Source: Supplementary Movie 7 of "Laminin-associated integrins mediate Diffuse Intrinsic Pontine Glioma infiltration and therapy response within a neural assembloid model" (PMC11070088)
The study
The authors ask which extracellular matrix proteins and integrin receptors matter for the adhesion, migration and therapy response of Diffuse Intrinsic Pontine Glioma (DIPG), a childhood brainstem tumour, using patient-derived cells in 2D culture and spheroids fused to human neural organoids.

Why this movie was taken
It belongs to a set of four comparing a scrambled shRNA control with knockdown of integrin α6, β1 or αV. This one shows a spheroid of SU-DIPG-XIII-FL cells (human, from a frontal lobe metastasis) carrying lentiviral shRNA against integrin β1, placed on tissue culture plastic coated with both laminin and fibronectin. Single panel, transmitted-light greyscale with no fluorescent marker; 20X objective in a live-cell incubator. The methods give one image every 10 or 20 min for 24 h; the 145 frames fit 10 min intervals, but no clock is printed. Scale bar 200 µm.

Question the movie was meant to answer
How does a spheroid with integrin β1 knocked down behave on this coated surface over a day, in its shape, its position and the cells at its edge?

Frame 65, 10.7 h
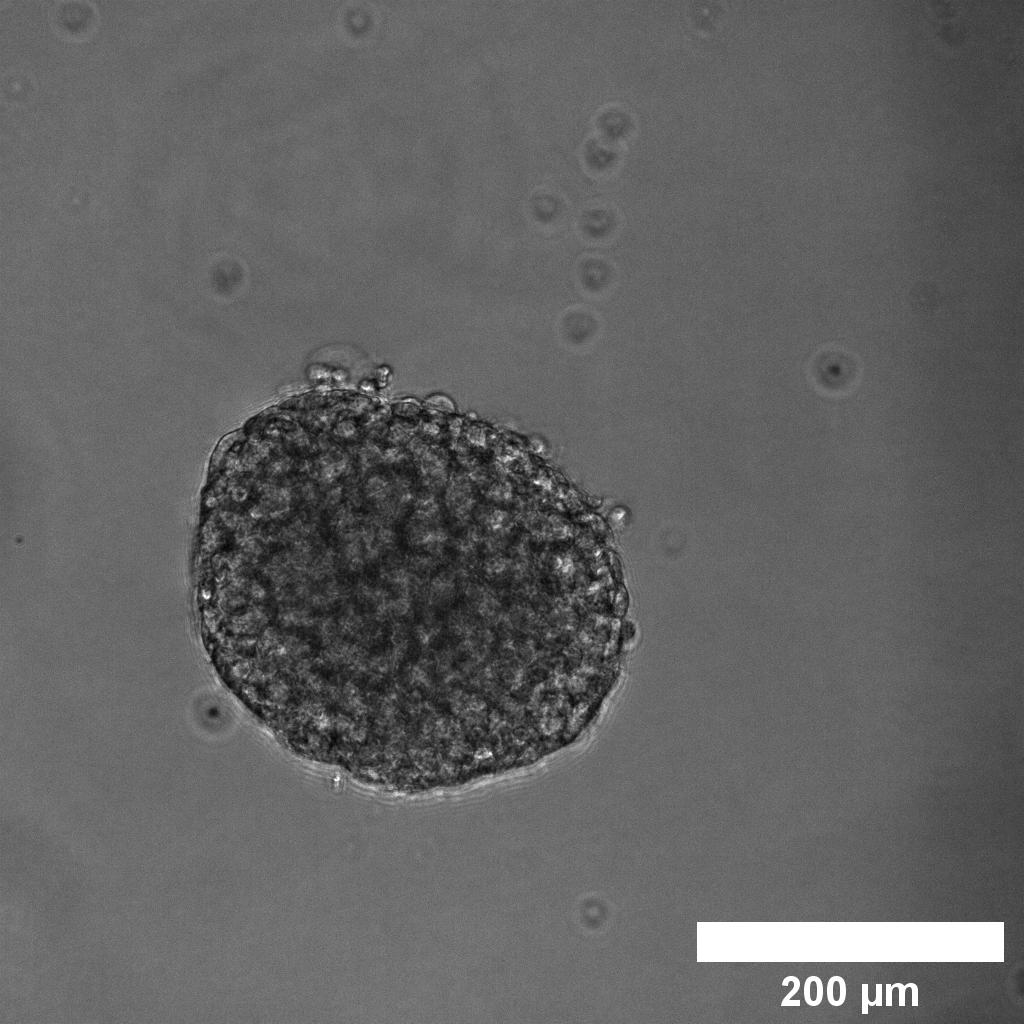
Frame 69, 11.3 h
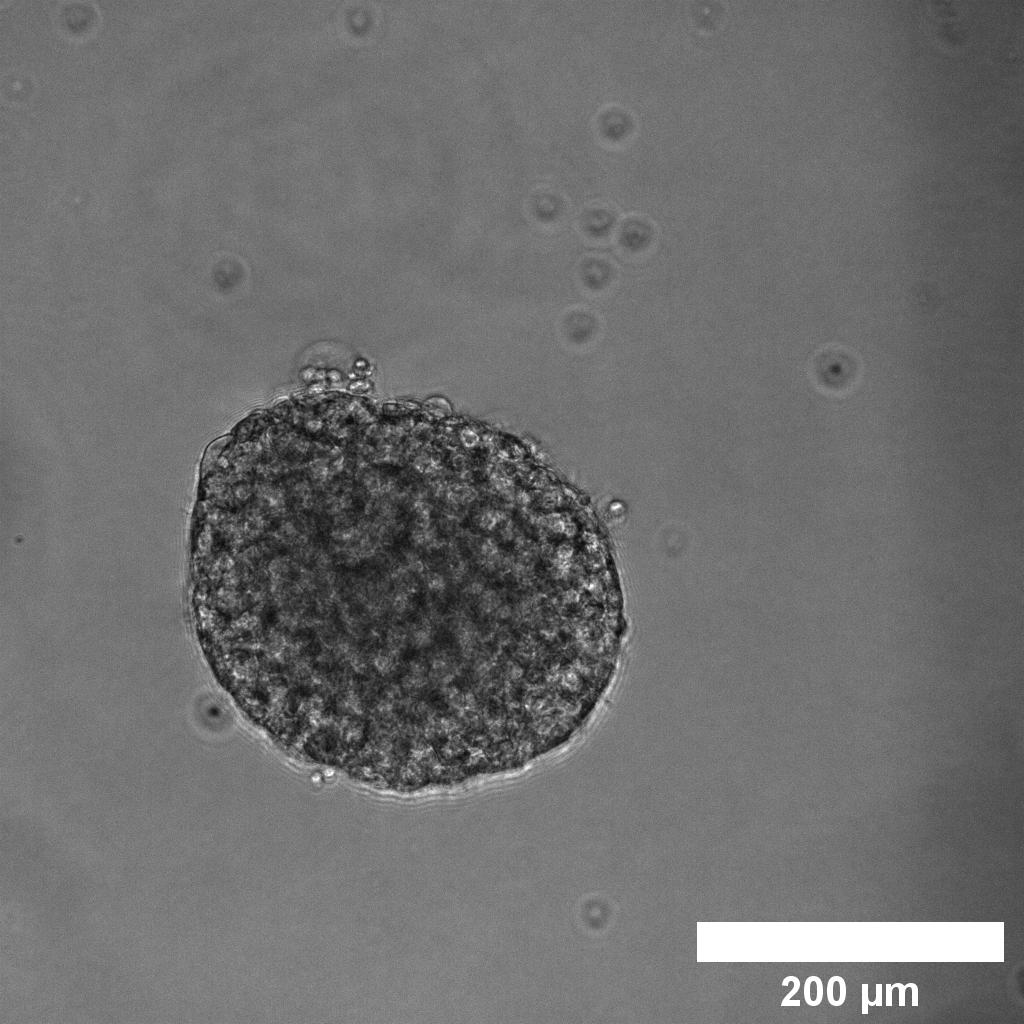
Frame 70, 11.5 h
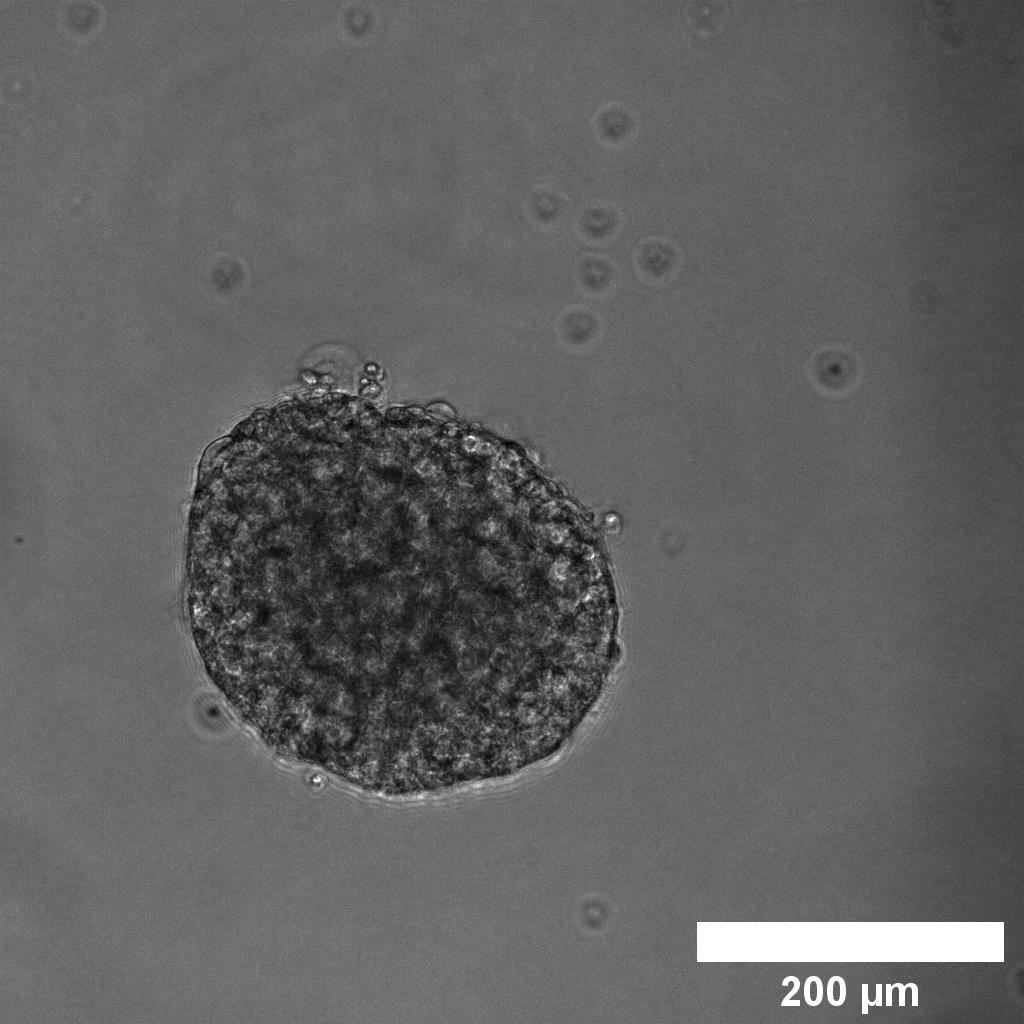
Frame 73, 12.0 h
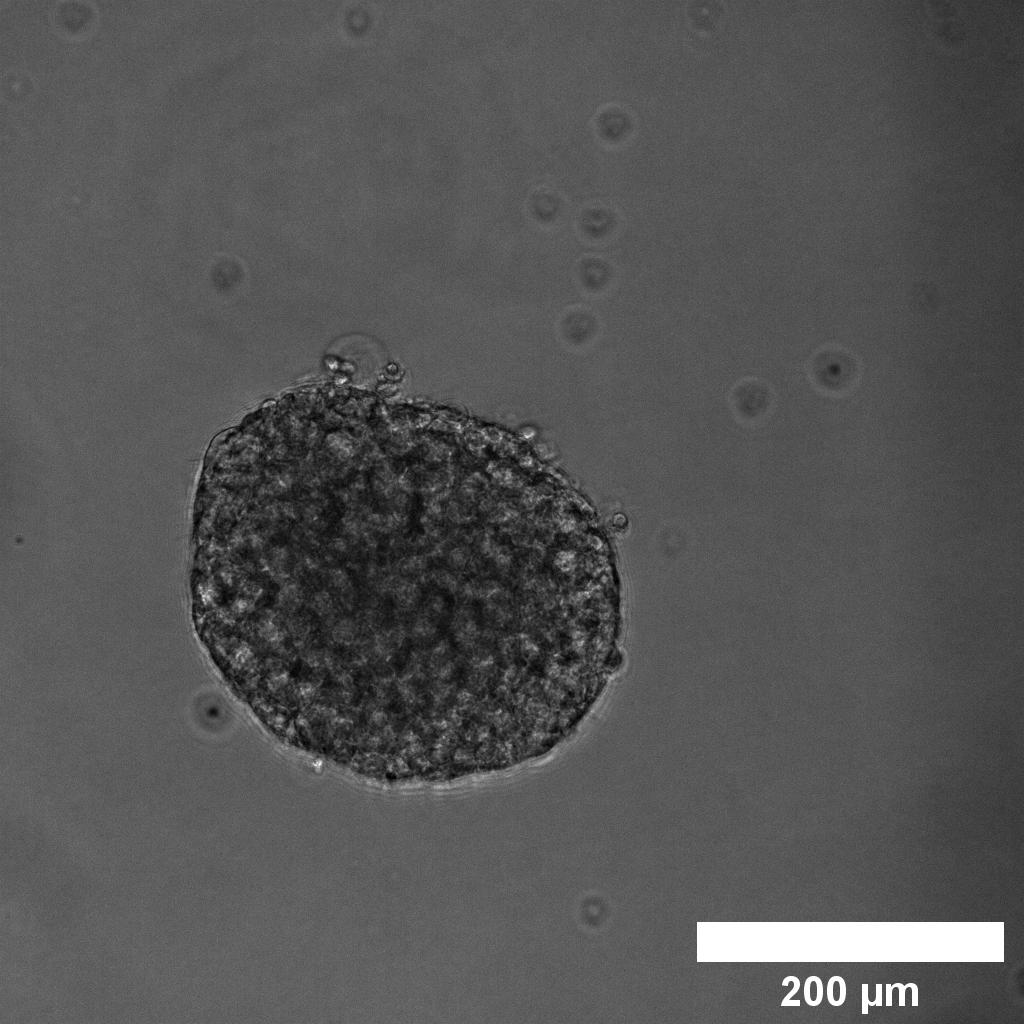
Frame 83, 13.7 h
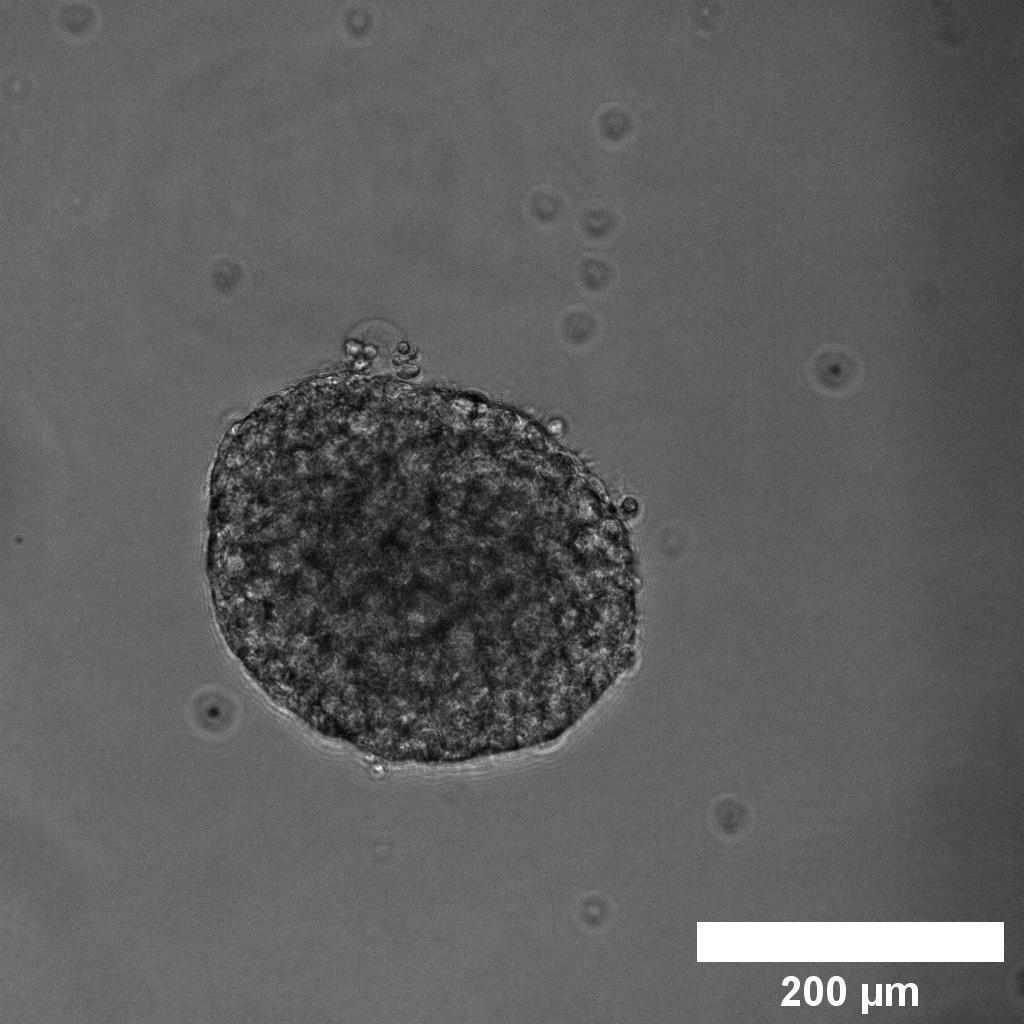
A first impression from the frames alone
A loose body circles part-way round the spheroid at nearly constant distance, then stops abruptly. Seen: at the sampled times 11.3, 11.5, 12.0, 12.3 and 13.0 h the drifting body lies at roughly the same distance from the spheroid's centre (about 250-260 µm by eye on the contact sheets). It sweeps an arc of roughly 90 degrees round the mass, then stays fixed to the end. The notes treat this only as independent drift at an angle to the spheroid. The arc was measured coarsely from five positions, assuming one body throughout. Inference: a current deflected round the mass, a curved floor or invisible halo of secreted matrix, or a live amoeboid cell steered by a gradient could each give a curved path. It goes fast between some frames (several µm per minute), which favours passive transport.

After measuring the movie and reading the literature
Loose cells drift around the tumour ball
A loose round body in the dish does bend around the tumour ball and then stop, but other bodies pass the ball on both sides at once and similar trips occur in sister movies, so it is most likely passive drift past an obstacle rather than an orbit or steering.

What cannot be tested comes first. These movies hold no beads, no spheroid-free field and no viability marker, and no second body was found moving during the arc in question. The current proposed below is therefore inferred for that body.

What is seen. One loose round body, followed in every frame, rested about nine hours near the top edge, came loose, crept past resting bodies, then turned through 94° about the spheroid in frames 69-79 at 2-6 µm/min. It stopped within one 10 min interval and stayed to the end. Its blur was similar moving and resting, so it probably travelled at or near the floor.

It was not an orbit. The distance fell from 369 to 246 µm and ended at 257. The last stretch alone is nearly constant, 260 ± 10 µm, but its best circle (radius 307 µm) is centred 55 µm from the spheroid's centre.

Other bodies help more. In the first 2.3 hours, two of two bodies tracked pass the spheroid on opposite sides, turning in opposite senses in overlapping frames, and both leave to the left. A third, farther away, runs straight in the same direction. This looks like a stream splitting at an obstacle; a single swirl or a holding halo would not give it. One clear arc and stop occurs in each of two of the five other movies opened: on collagen-I without knockdown, and with αV knocked down. Two further, less clear trips were seen by eye. The scrambled control could not be tested. So the arc does not require β1 loss.

What speaks against this reading. Slow flow past a sphere beats a straight line in five of five arcs fitted, yet for this body it does no better than a concentric circle (11 against 10 µm), and a free circle is better still. One early track bends little, -13° net. The spheroid moved slightly against the body's direction. The stream must have changed direction between episodes, and the release after nine hours is unexplained.

I put passive drift at about 75% and a live steered cell at 5-10%. The cause of the current, and whether stopping is adhesion, are untested.

The source text, Figs 1-2 and the supplement legends do not mention loose bodies; the Fig. S8 image could not be opened. Cancer cells stopping abruptly on laminin in pumped flow are known (PMC2363138). What remains is an ordinary case, with a practical caution: currents could also nudge weakly attached spheroids, which was not tested here.

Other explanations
1. Live cell crawling or steered by a gradient (about 10%). For: long rest, release, irregular steps past a resting cell in frames 60-68, permanent stop, probable floor contact. Against: up to 5.9 µm/min with a round outline and no visible protrusion; opposite turning of A and C; similar arc on collagen-I. No viability test possible.
2. Curved floor or invisible halo holding bodies at a distance (about 8%). For: 246-260 µm in frames 72-79; concentric circle fits this body as well as Stokes. Against: arc 55 µm off-centre; A (200-370 µm) and C (183-345 µm) come nearer and leave. A sloping floor as a driver is not excluded.
3. Swirl from spheroid rotation or a vortex (about 4%). Against: about 2° orientation change in frames 69-79 (an outline measure, so it could miss rotation of a near-round mass); A and C turn opposite ways.
4. Track join, stage shift or splice (about 3%). Against: continuous track, fixed body jitters 1-2 px, no duplicate frames.

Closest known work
PMC2363138 (opened), nearest: five cancer cell lines carried by imposed shear stop abruptly on laminin without rolling, partly through α6/β1/β4 integrins. Same: a carried body stops abruptly on a laminin coat. Differs: pumped flow, seconds not minutes, no spheroid; here a similar stop occurs on collagen-I and adhesion is unproved.
PMC6237340 (opened): fluid flow, convection and vessel movement redistribute cells in wells. Differs: seeding uniformity, no obstacle or tracks.
PMC11070088 (opened): source; whole-spheroid walking only.
Left as new: only the documentation of bodies streaming past and stopping near spheroids in these movies. Flow splitting round a sphere is textbook physics (established knowledge, not looked up).

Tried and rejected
Concentric orbit: rejected over the whole trip (246-369 µm) and off-centre by 55 µm; over frames 69-79 alone a concentric circle fits to 10 µm. Two bodies joined: rejected. Need for β1 knockdown: not supported, 1 clear arc each in Movies 4 and 8. Automatic linking in other movies: discarded, contaminated by spheroid edge and background. A 'neutral' tracer in frames 69-79: none found. Track C as strong bending: weakened, -13° net heading change. Searches on currents and spheroids: nothing closer.

